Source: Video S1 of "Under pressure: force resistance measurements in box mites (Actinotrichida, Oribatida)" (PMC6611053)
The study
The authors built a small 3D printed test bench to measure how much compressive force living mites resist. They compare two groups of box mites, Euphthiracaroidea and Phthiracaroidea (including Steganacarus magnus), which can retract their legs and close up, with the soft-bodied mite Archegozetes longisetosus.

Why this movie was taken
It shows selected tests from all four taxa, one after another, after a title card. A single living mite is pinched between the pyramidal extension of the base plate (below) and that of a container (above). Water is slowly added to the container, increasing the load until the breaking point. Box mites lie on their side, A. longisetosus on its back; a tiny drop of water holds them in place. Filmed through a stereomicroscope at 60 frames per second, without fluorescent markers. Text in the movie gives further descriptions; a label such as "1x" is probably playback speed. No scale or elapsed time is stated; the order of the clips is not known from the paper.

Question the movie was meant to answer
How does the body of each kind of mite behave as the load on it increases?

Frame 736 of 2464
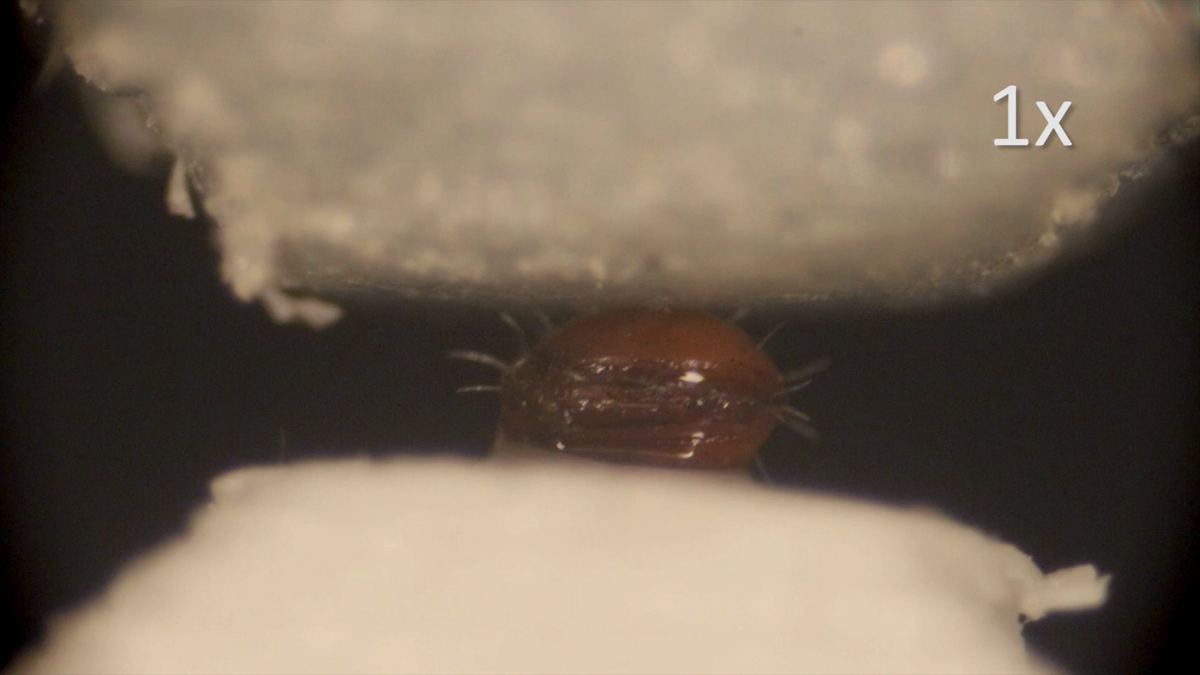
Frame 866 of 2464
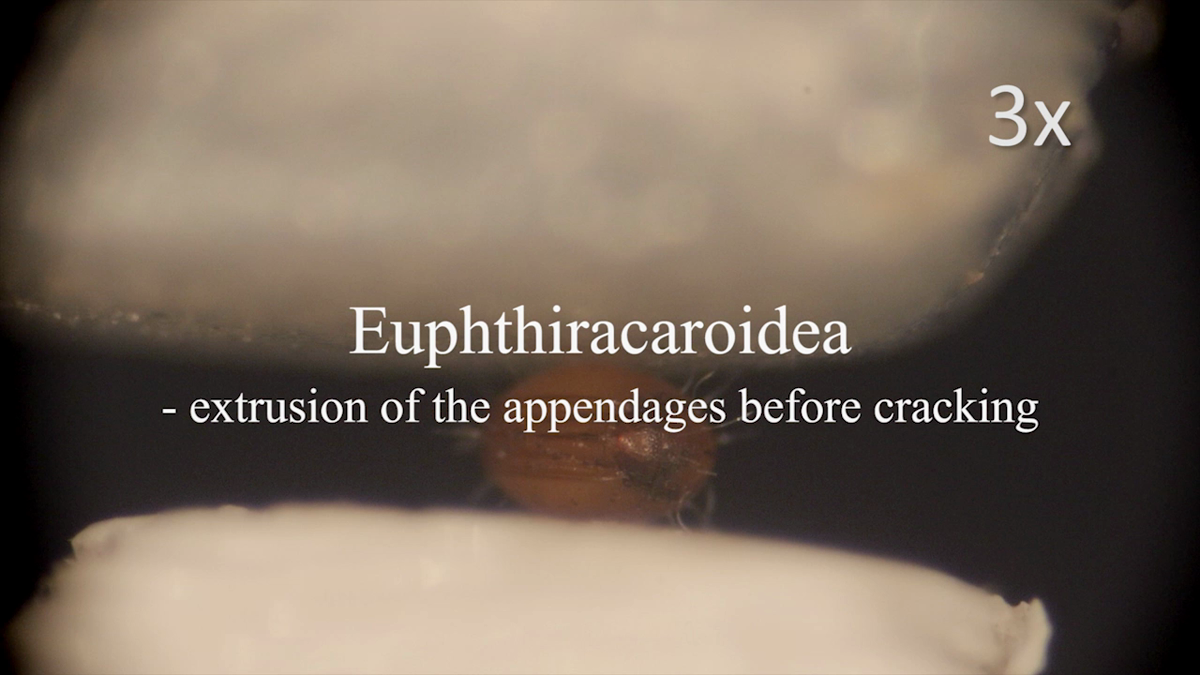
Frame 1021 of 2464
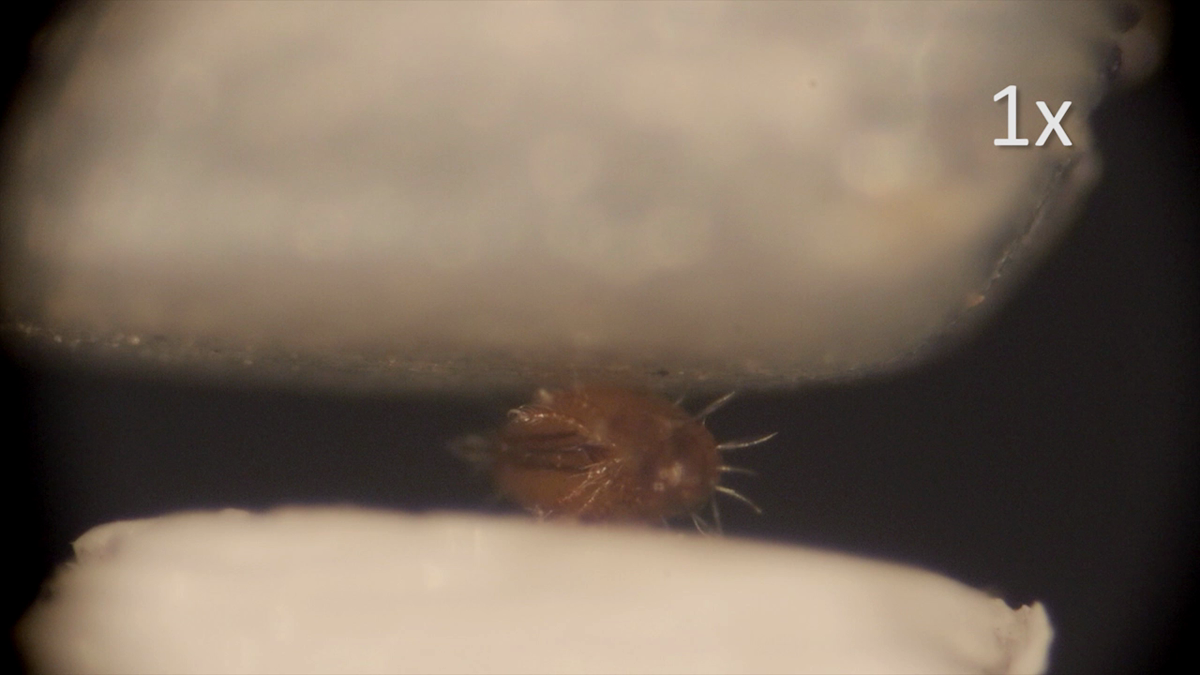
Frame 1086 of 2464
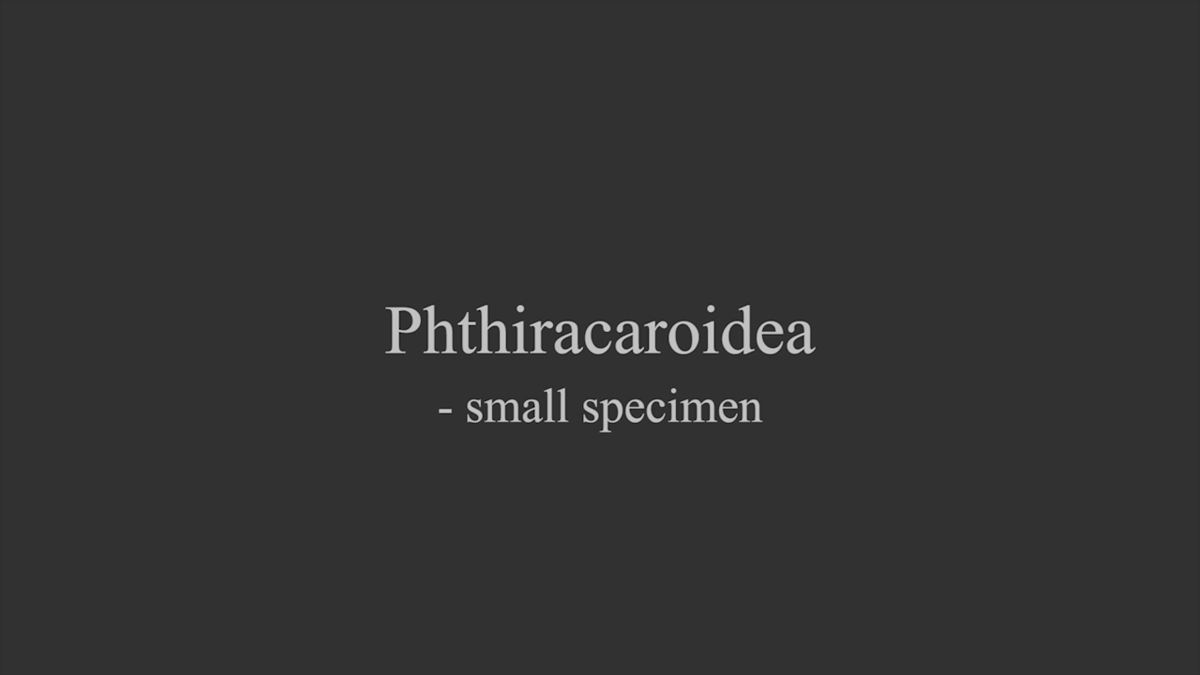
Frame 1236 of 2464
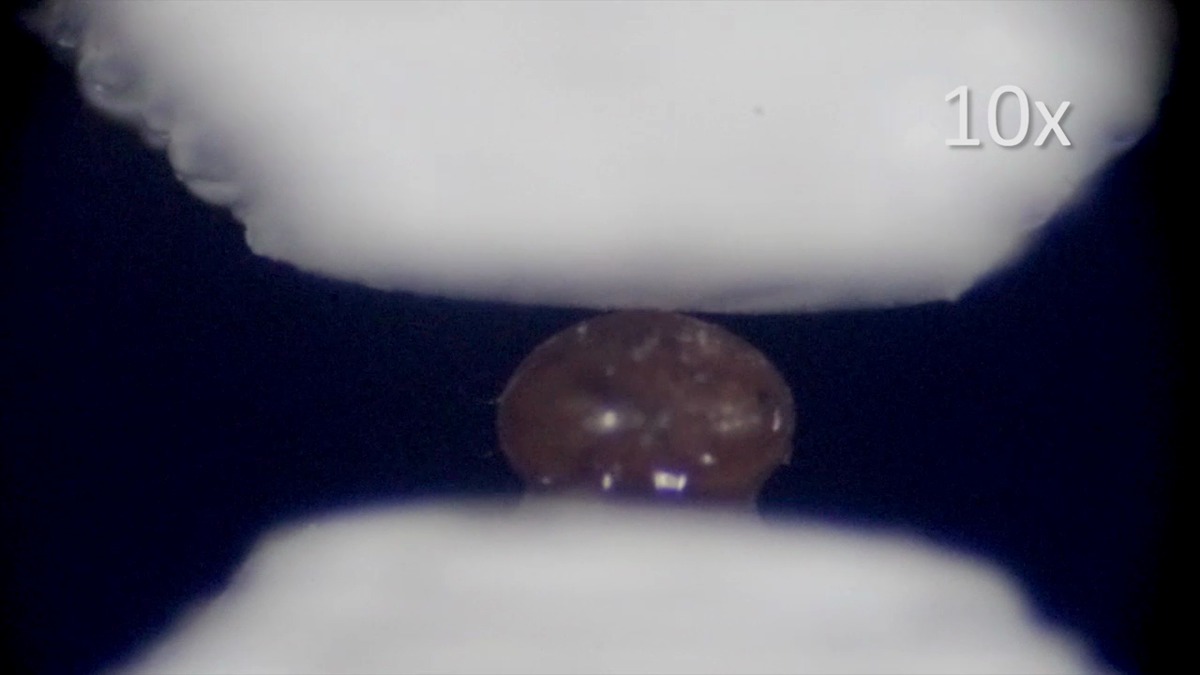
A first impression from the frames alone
Shell collapse follows forced leg extrusion so closely that the two failures may be coupled. Seen: at 976 the body is closed and domed. By 1021 the appendages are out and the notogaster is still domed, and by 1046 only a thin remnant lies between the plates, all at the 1x label. Established: the load rises slowly as water is added, so it should change little over such a short stretch. Inference: two independent failures falling so close together would be a coincidence. Opening the lid may release haemolymph pressure or remove the prodorsum as a brace, so that the dome then buckles. This would make closure part of the load-bearing structure as well as a cover for the legs. It qualifies the earlier note that losing closure did not by itself bring the dome down: the dome did survive opening, but only briefly. A plate already sinking during a slow failure, or an unmarked cut, are alternatives.

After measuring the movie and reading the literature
Popped-open box mites still carry more load
In one clip a squeezed box mite's legs pop out just before its shell is crushed, but in the authors' table all nine mites that opened went on to bear more weight, so the film does not show that opening makes the shell fail.

What could not be tested comes first: there is no force trace, no uncut recording, and no mite with its lid glued or propped. Cause therefore cannot be settled from this film.

Euphthiracaroid box mites fold a front lid over their retracted legs. In the one extrusion clip, a mite squeezed side to side bursts open and is then flattened. The first reader asked whether losing the lid made the shell fail.

The sequence is real. The mite is closed to frame 1001, open by 1011, still domed at 1021 and crushed by 1026. As the legs emerge the upper plate sinks 14-15 pixels, about a tenth of the gap, and then does not move until the crush. One of my earlier measures missed this sinking, but it had no control; the later one recovered a known shift.

The coupling reading does not survive the paper's own numbers. Nine of 25 mites opened first, and 9 of 9 then carried more: 0.95 to 21.14 g more, median 5.3 g. Opening load does not detectably predict breaking load (n = 9), and the paper finds the same breaking load in 9 opened and 16 unopened mites. The other euphthiracaroid clip shows a crush with no opening first. This meets one of the first reader's own conditions for refutation.

Some numbers speak the other way. Four of nine broke within 30% of their opening load. The difference between groups has a wide interval, -4.2 to +7.6 g, so a moderate weakening could hide there. The mites chose their own group by opening or not.

Why is the lag so short on screen? Even the smallest recorded gap needs about 1 mL of water, added slowly as drops. The operator noted the weight at opening. The picture trembles by 1-2 pixels while the mite is closed and nearly stops after opening, in the only two intervals available. That suggests a pause in filling and then a cut, but I found no dissolve and no lasting plate shift, and some earlier intervals were also quiet. The lag should not be read as a biological time.

The best account is the authors': side load compresses the flexible body, the lid opens, and the shell breaks later at its own limit. That pressure drives the opening is inferred. It applies to these Euphthiracaroidea only.

Side note: the text's 12.9 g mean for opened mites is the table's median (mean 18.09), and the boxes in Fig. S2 appear swapped.

The observation is reported and tested in the source; the causal reading is not supported.

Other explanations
1. Opening causes prompt buckling. For: short lag; 14-15 px sink at opening; 4 of 9 broke within 30% of opening load. Against: 9 of 9 bore more load, 5 of 9 at least 1.6 times; no difference in final strength; the plate is still after opening. As a rule 0.05; in this one animal 0.15.

2. Loading paused after opening and the film cut before the crush. For: the smallest recorded gap is 0.95 g, about 1 mL, under slow dropwise filling; the weight at opening was noted; jitter falls in 2 of 2 intervals after opening. Against: no dissolve, no lasting lower-plate shift, and some quiet intervals before opening. About 0.55; it overlaps with the best explanation.

3. Slow failure already under way. For: gradual plate creep of about 3-6 px before opening. Against: zero further movement from 1011 to 1021, then a drop within 5 frames. 0.1.

4. Modest weakening hidden by small, self-selected groups. For: wide interval. Against: no positive evidence. 0.15.

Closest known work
PMC6611053 (the source; opened): same event, paired opening and breaking loads, and a test that opening did not alter the final breaking point. What is left as new: only the step in plate height at opening and the stillness after it, in 1 animal. No other paper was opened. Five searches returned no test of load bearing after ecptychosis; PMC6955947 (stag beetle elytra, snap-through; abstract only) is distant, an isolated wing cover and not a closed body. The ptychoidy mechanics papers cited by the source did not come up.

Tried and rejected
Lower-plate sinking as a load proxy: the least-squares tracker failed its control (0.06 for 0.5 px). Phase correlation of the upper plate missed a movement that the controlled template match finds. Edge steps in the other clips as a control for the step at opening: the largest, 8 px in the first euphthiracaroid at 586, coincides with a change of speed label and looks like whole-picture vibration; the edge measure does not separate vibration from plate sinking, so that comparison is not used as proof that the step is unique. The last clip has jitter up to 17 px. Dissolve at 1006 rejected. The second change in the Archegozetes clip (411) is the fade to the next title. One jitter run failed with an error and was redone.

